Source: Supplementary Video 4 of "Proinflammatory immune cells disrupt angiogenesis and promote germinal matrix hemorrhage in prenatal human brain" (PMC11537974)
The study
The authors ask how immune cells (CD45+) of the prenatal human brain interact with developing blood vessels, and what this means for germinal matrix hemorrhage in preterm infants. One test is a culture assay in which human umbilical vein endothelial cells (HUVEC) are seeded on Matrigel, with or without CD45+ cells sorted from prenatal brain.

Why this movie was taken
It is the HUVEC-only condition, the reference for the co-culture movies. 20,000 HUVEC were seeded in one well of a 96-well plate coated with growth factor-reduced Matrigel, in EGM-2 medium, with no CD45+ cells. Single panel, greyscale, no fluorescent marker visible. Imaged with an Incucyte S3, 4x objective; the paper states a frame every 5-10 min, and the frame count and clock suggest about 10 min. The printed clock runs from 0 h to 1 d 16 h (40 h). Field 4.34 x 3.25 mm; scale bar 1.00 mm. The frames carry no condition label; the condition comes from the text.

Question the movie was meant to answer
How do HUVEC on their own arrange themselves on Matrigel over time, and how much branching, if any, do they show?

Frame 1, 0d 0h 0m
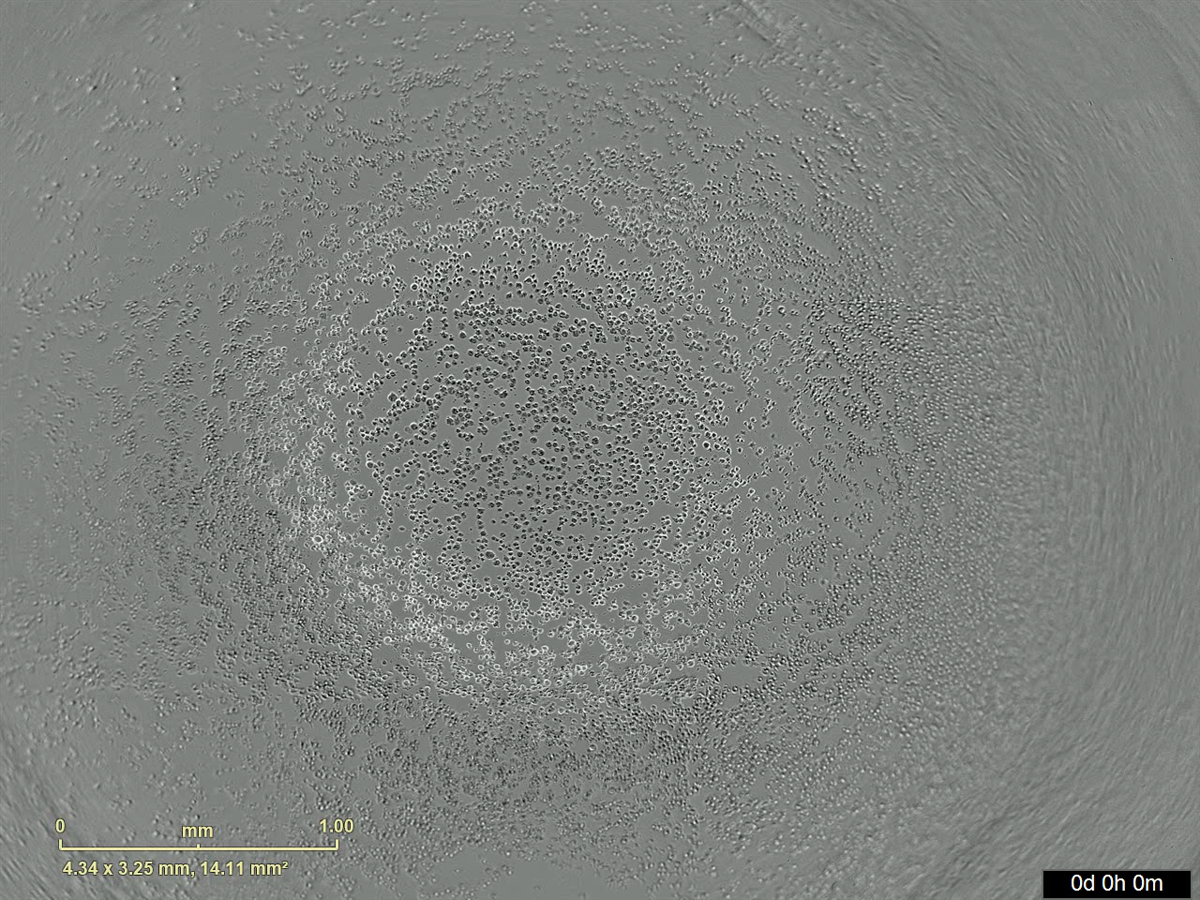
The endothelial cells have only just been seeded and have not yet engaged the gel: nearly all are round, separate or touching in small clumps and short rows, with no flattened edges or processes visible where focus is good. The contacts probably reflect how the cells settled, rather than chosen partners. The dark-centred and bright-rimmed cells are the same HUVEC at different focal heights, probably because the gel surface is curved, so the rings do not mark two populations.

The system has two parts. HUVEC are venous endothelial cells, and Matrigel is a soft basement-membrane extract rich in laminin and collagen IV. In other work, HUVEC bind such a matrix through integrins, extend protrusions, pull on the gel and, guided by tension and VE-cadherin contacts, line up into cords enclosing cell-free meshes within hours. Those cords usually thin and collapse within a day or so. Proliferation contributes little, so the network is built by rearranging the cells already present. EGM-2 supplies VEGF, FGF and other growth factors, although the gel itself is growth factor-reduced.

With no CD45+ cells added, this well tests what endothelium does alone: how much it branches and how long the branches last. Seeding is dense centrally and sparser toward some edges, which may shape the local mesh.

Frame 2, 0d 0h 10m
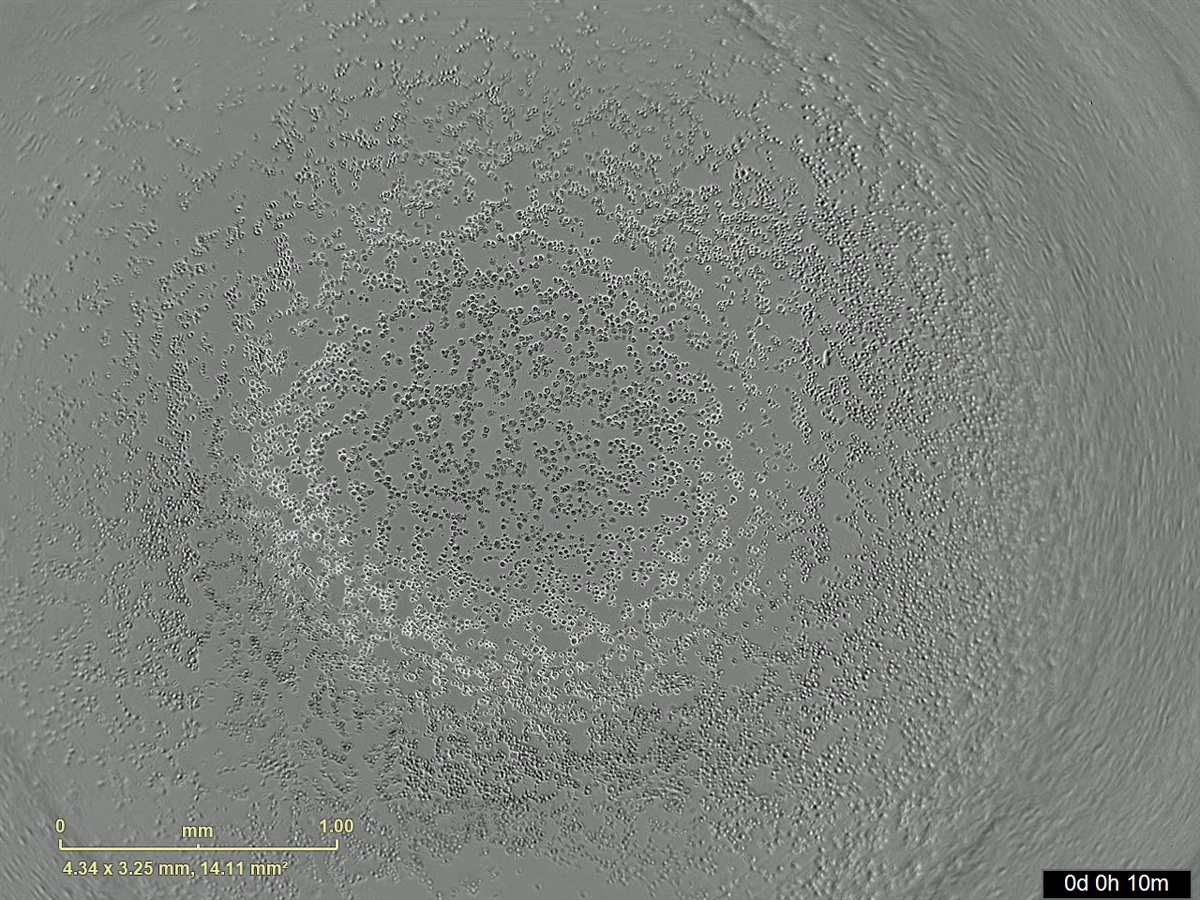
The endothelial cells are still round and only loosely held by the gel, but neighbours have drawn together: many now sit in small clumps and short, beaded chains, with wider bare patches between them in the middle of the well. Individual cells cannot be matched confidently between the two frames, yet the coarse layout of crowded and bare areas is largely kept, with a net shift of no more than about 10 µm. The cells have therefore not been swept across the well; each has mostly moved by about its own width.

HUVEC usually crawl only tens of micrometres per hour, so ordinary migration is too slow for so widespread a regrouping. More likely, cells that had not yet anchored rolled or settled into contact and stuck where they touched, although gentle medium movement could have helped.

Integrin binding to laminin and early cadherin contacts can begin within minutes in other work, so adhesion may be starting, but no clear spreading, elongation or long processes are visible to show it. The chains are therefore not yet cords, and the gaps between them are not yet meshes. They may bias which neighbours connect once the cells begin to pull. The bright-rimmed zone has also shifted, which supports a focus effect rather than a second cell type.

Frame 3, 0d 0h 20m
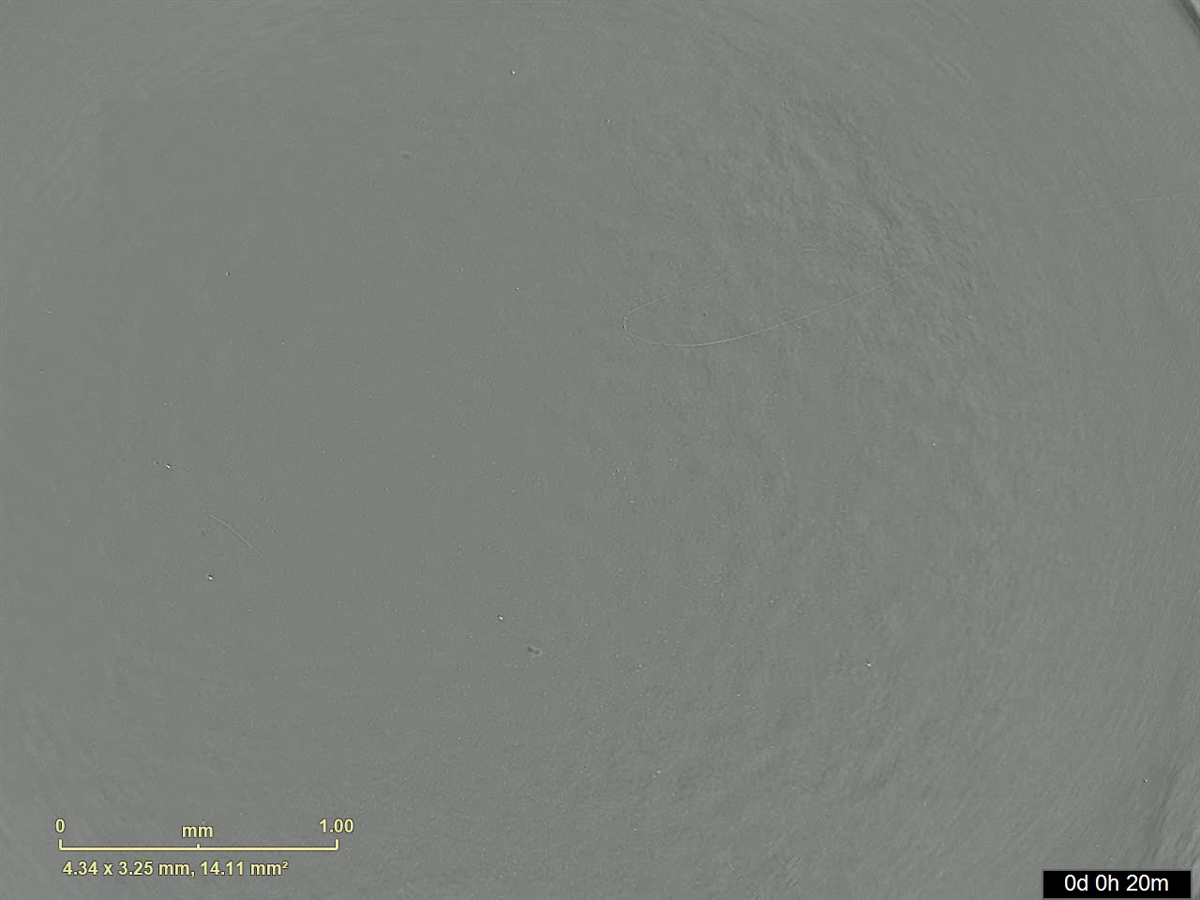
The endothelial cells cannot be assessed at this time point: the thousands of round HUVEC present ten minutes earlier are missing from the whole field, leaving only faint surface texture, a few specks and fine scratch- or fibre-like lines. The likeliest reason is that the autofocus settled on another plane, perhaps the plastic beneath the gel, so the cells are probably still there but unseen.

A biological loss fits poorly. Dying HUVEC would round up, bleb and leave debris over hours, and migration is far too slow to empty millimetres of gel in ten minutes. Loosely attached cells could in principle be washed off, but such a complete clearance, with no clumps left, would be surprising in an undisturbed well. If the cells reappear in similar numbers, detachment can be set aside. For now, this frame says nothing about adhesion, spreading or early cord formation.

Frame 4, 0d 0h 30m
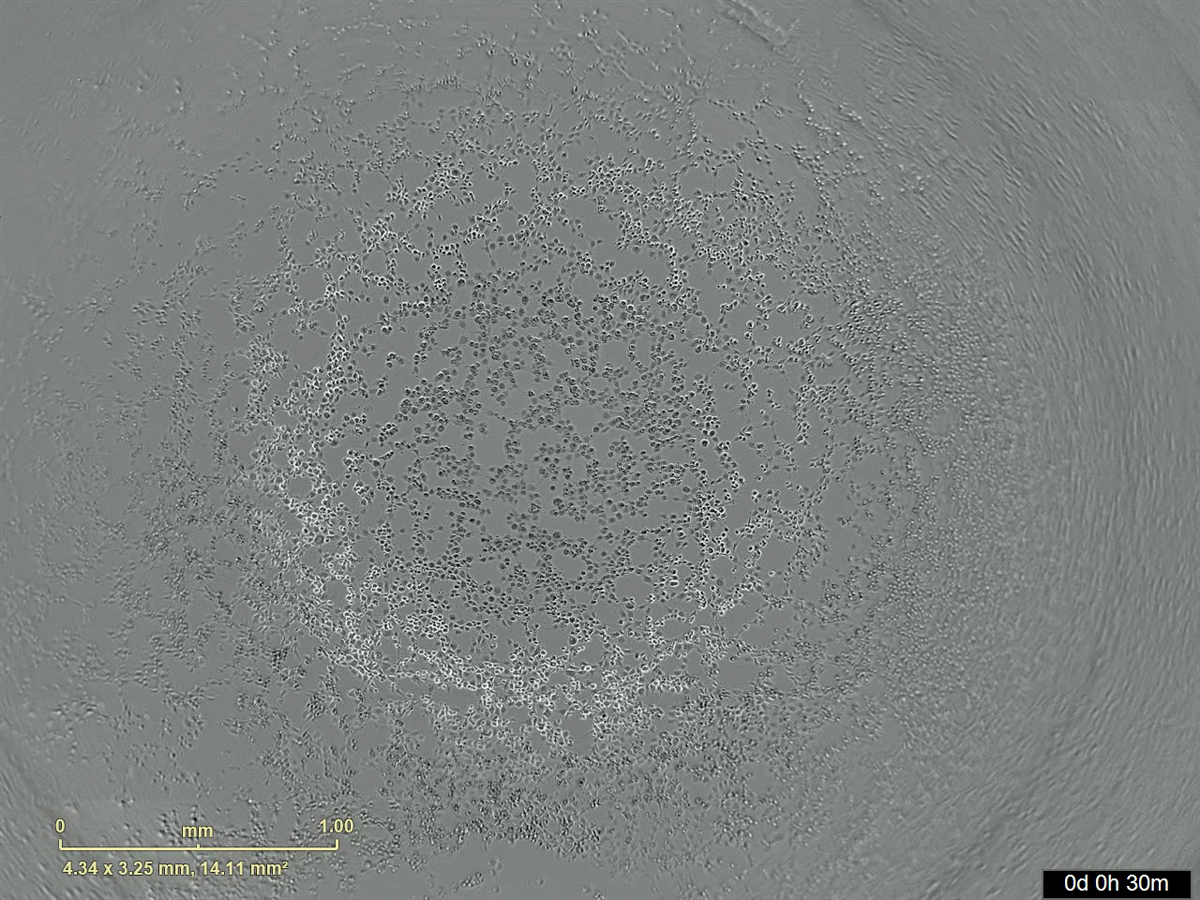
The endothelial cells are back across the well in dense numbers, so detachment can be set aside: the blank frame was almost certainly a missed focal plane. HUVEC sit side by side in beaded strings and clusters around many roughly rounded bare patches, about 0.1-0.15 mm across, and this layout largely carries over from the one at 10 min. It is a loose, net-like pre-pattern rather than a network of cords, because the strings are several cells wide in places, often broken, and made mostly of cells that have not elongated.

Spreading has nevertheless begun. In the best-focused part, many cells have lost their sharp round rim and lie flat against the gel between the remaining round ones, some are angular or tapered, and a few send thin processes across bare patches. This probably marks the first integrin-based spreading on laminin. Contacts between neighbours may be starting to hold through cadherins, and early traction could be widening the gaps, although the settling pattern explains much of the arrangement. The unseen interval prevents a rate from being measured, and outer cells are too blurred to judge.

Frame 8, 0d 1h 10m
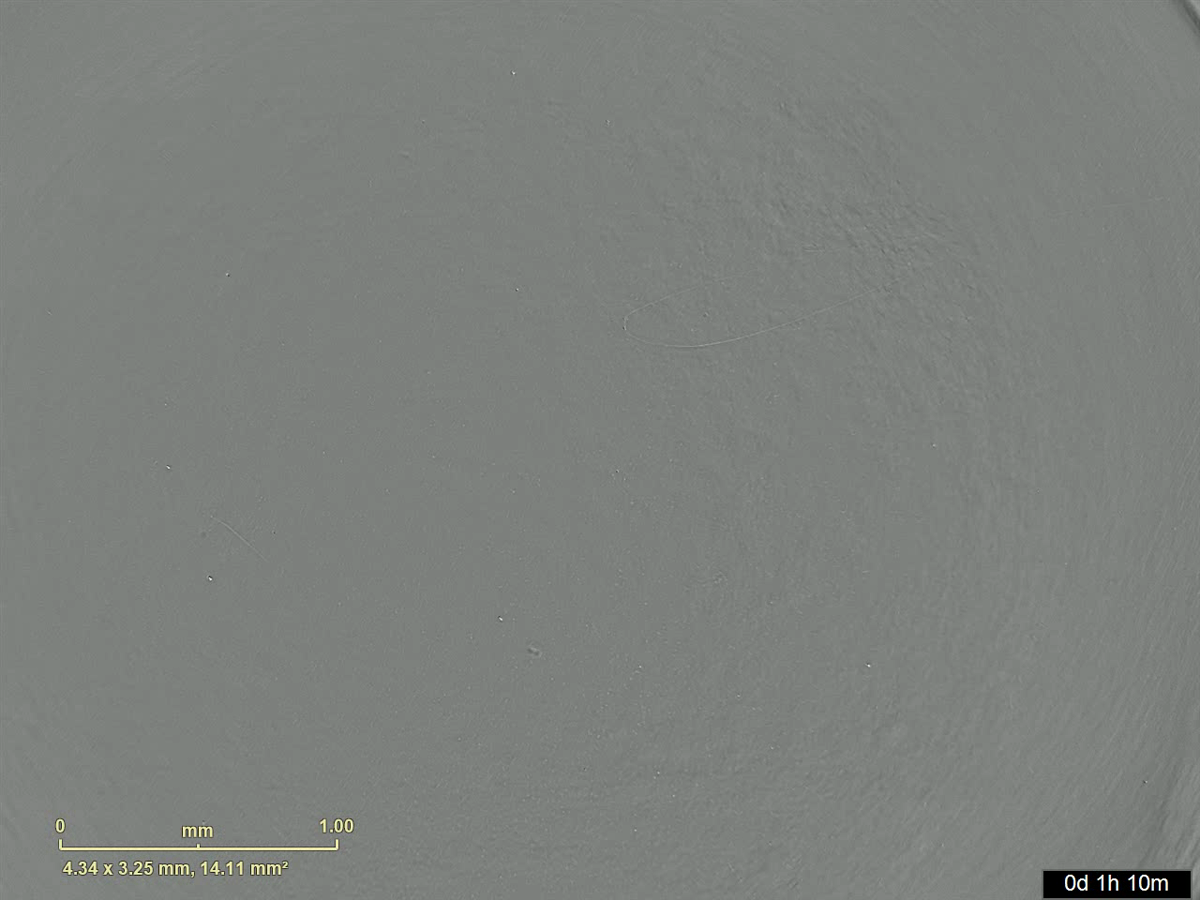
The endothelial cells switch from resting on the gel to gripping it. Between 30 min and 1 h many HUVEC lose their round outline, become angular or spindle-shaped and send out thin processes, some reaching across bare gel to cells on the far side. Several bare patches keep their places while their borders become smoother and more continuous, so the cells are now anchored and the settling pattern is being converted into an early mesh. The change looks gradual, already plain by 40 min in the best-focused centre, and uneven, with many round cells remaining among the spread ones.

Integrin binding to laminin, followed by actin-driven protrusion, probably underlies this. Bridging processes may let cells sense one another through contact or strain in the gel, but neither junctions nor traction can be seen directly.

At 1 h 10 min the cells vanish everywhere at once, leaving the same bare texture as at 20 min. This is almost certainly another missed focal plane, so it says nothing about network loss.

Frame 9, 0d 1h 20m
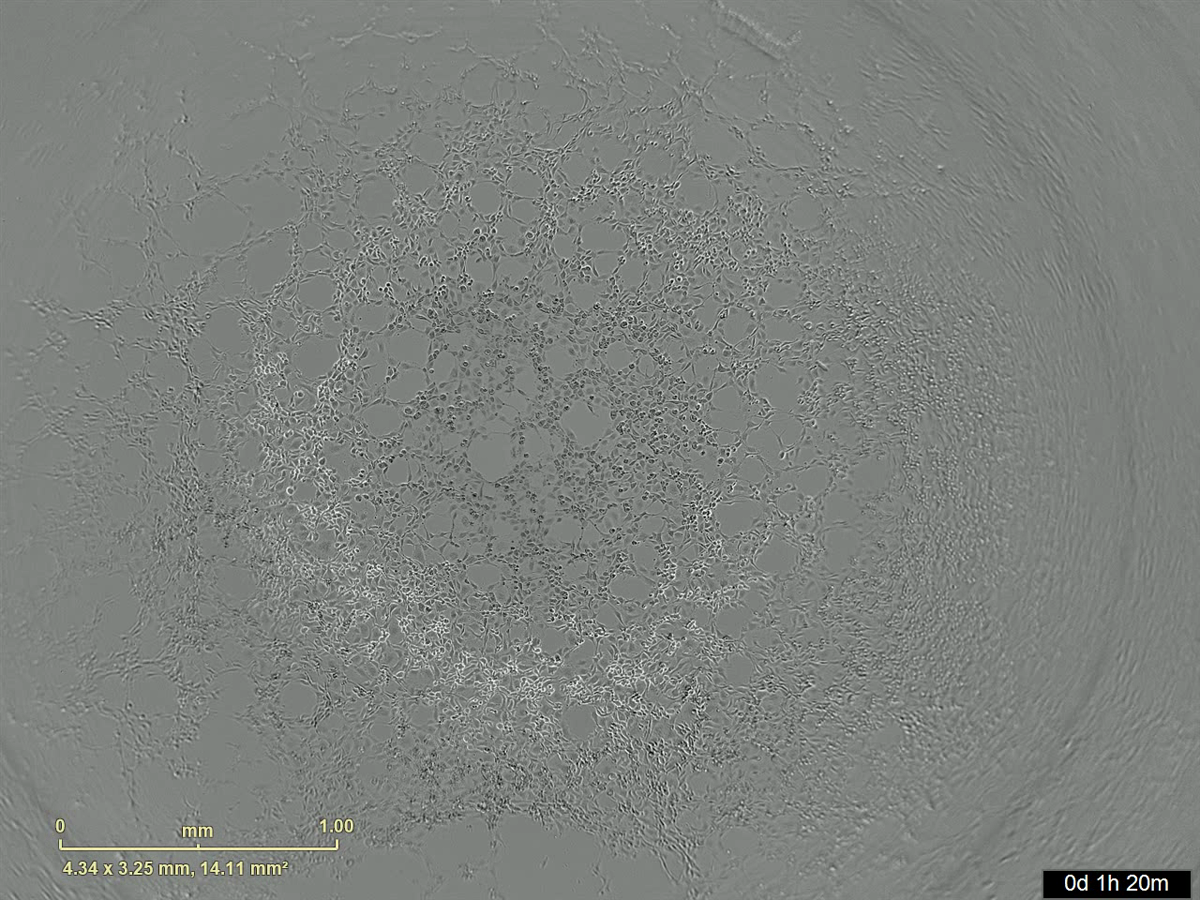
The endothelial cells are back and further along, so the empty frame at 1 h 10 min was another missed focal plane, and the cells kept assembling while unseen. Many HUVEC are now spindle-shaped or angular, with thin processes crossing narrow gaps. Around several rounded bare patches, the bordering cells lie lengthwise along the rim, giving smooth edges. The patches are roughly 0.1-0.17 mm across, at most slightly wider than at 30 min, so the main change so far is in cell shape and alignment rather than in mesh size.

Rim alignment would be expected if anchored cells were pulling on one another and on the gel through actomyosin, but this tension is inferred. Cell density seems to set the local form: sparser outer areas already have slender, branching strands around wide gaps, while the crowded centre holds broad, multicellular bands with many cells still rounded. This is an immature mesh, and HUVEC are starting it without CD45+ cells.

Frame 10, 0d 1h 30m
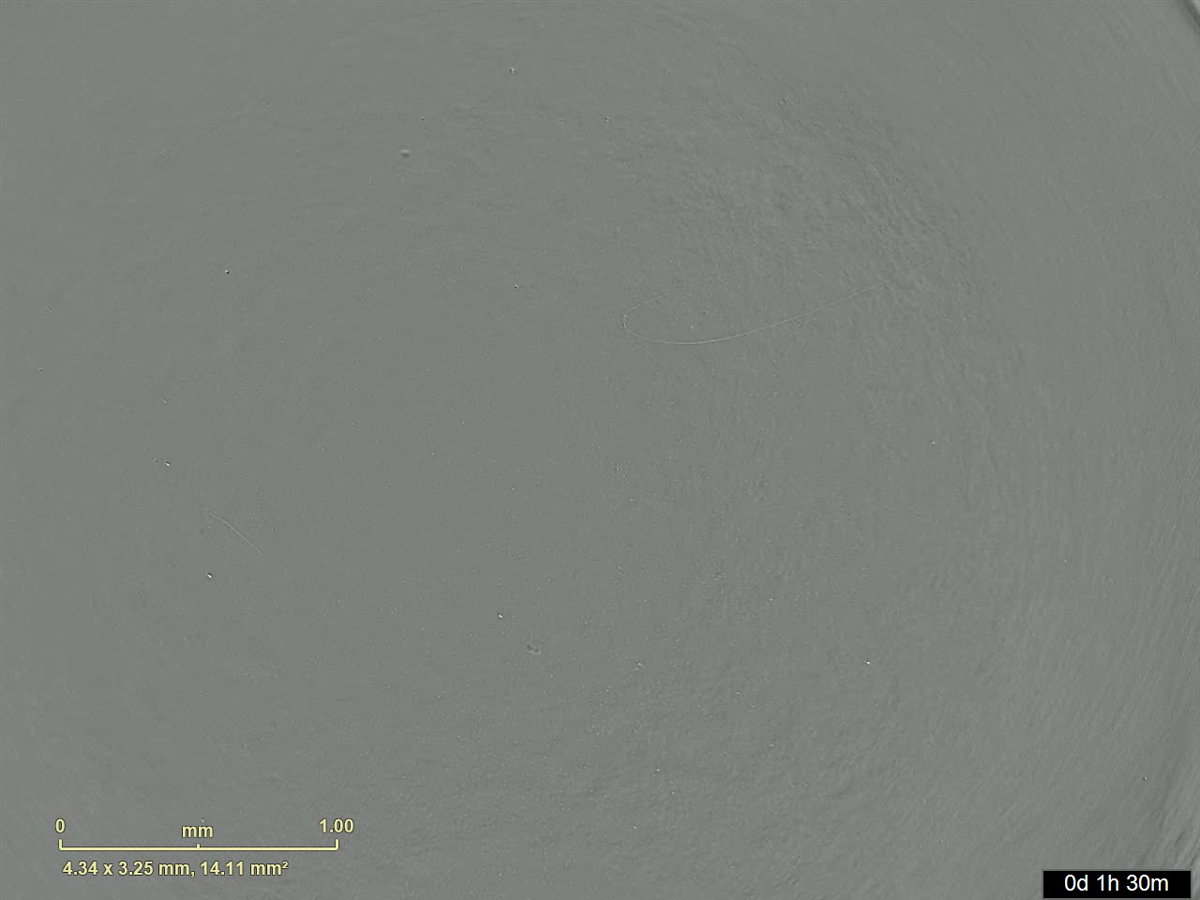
The endothelial cells cannot be assessed at 1 h 30 min: the spindle-shaped HUVEC, their bridging processes and the rimmed bare patches of ten minutes earlier are all missing at once, leaving bare texture with a few specks and fine fibre-like lines. This is almost certainly a third missed focal plane, since the cells returned after the same kind of blank at 20 min and 1 h 10 min, and the second time they came back more spread than before.

Real loss is even less likely now than at 20 min, because many cells had anchored and linked to neighbours. If such a mesh failed, it would be expected to retract into clumps or peel away as sheets, leaving remnants, and none are visible. The cells are probably still elongating and aligning out of view, but this frame supplies no evidence on branching, mesh size or tension.

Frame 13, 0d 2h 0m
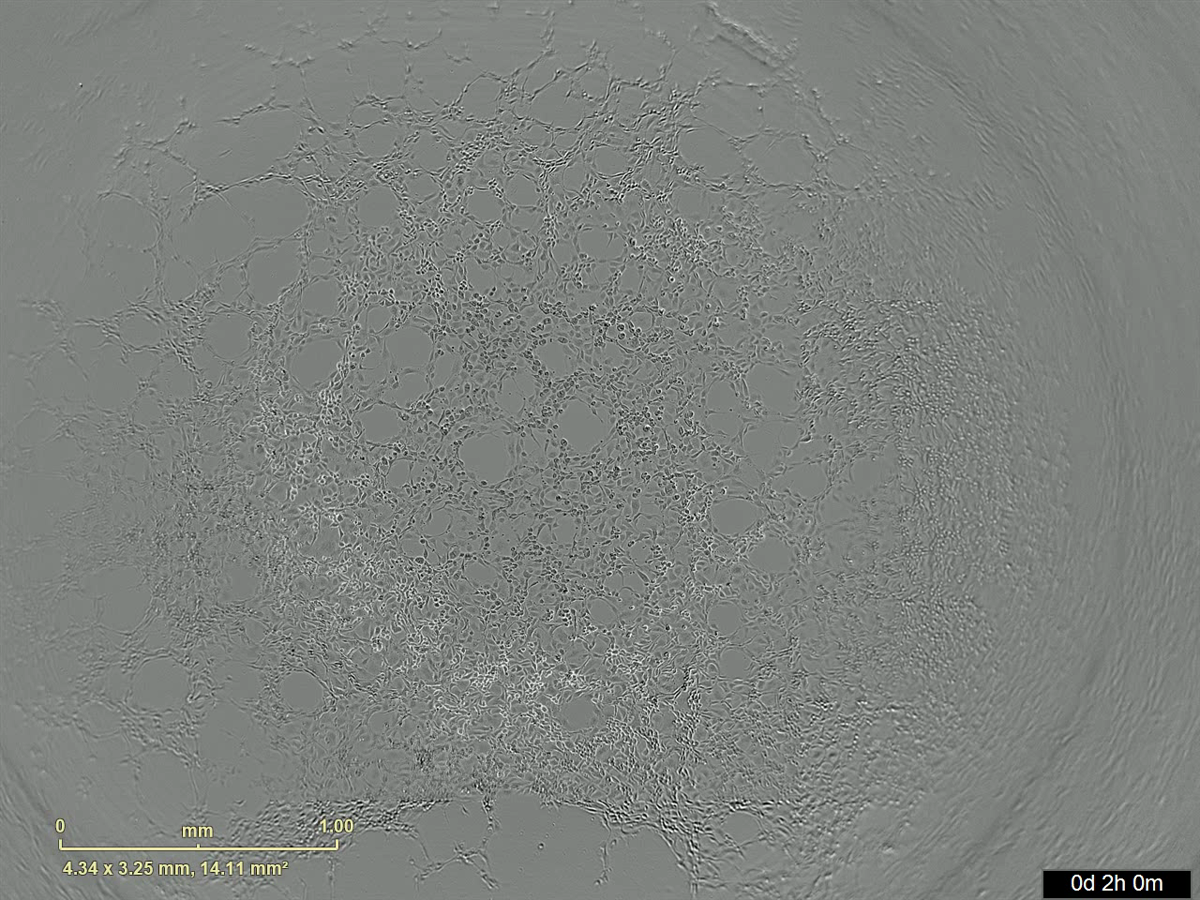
The endothelial layer starts to draw in at its lower edge while its central mesh holds. The HUVEC are visible at 1 h 40 min, lost at 1 h 50 min and visible again at 2 h. The blank views share the same fixed specks, so the instrument probably returned to one cell-free plane, perhaps the plastic.

The lower margin of the layer now lies roughly 70-80 µm further in than at 1 h 20 min and forms a clearer arch over bare gel, with a few cells left outside it. This is the earliest sign of collective pulling, probably by actomyosin, although sharper focus at 2 h makes the distance approximate. A free margin would be expected to yield first, because no network lies beyond it to pull back.

Between the two readable views of this interval, the larger central bare patches keep their positions and widths, up to about 0.18 mm. Their rims are lined by elongated cells, and slender processes link neighbours across narrow gaps. Adhesion probably holds this pattern, with forces around each central gap near balance or acting too slowly to show.

Many central cells remain rounded or in broad crowded bands, so compaction into cords is incomplete. In sparser outer areas, thin branched strands enclose wider polygonal gaps, probably because fewer cells share each border. This branching has arisen without CD45+ cells.

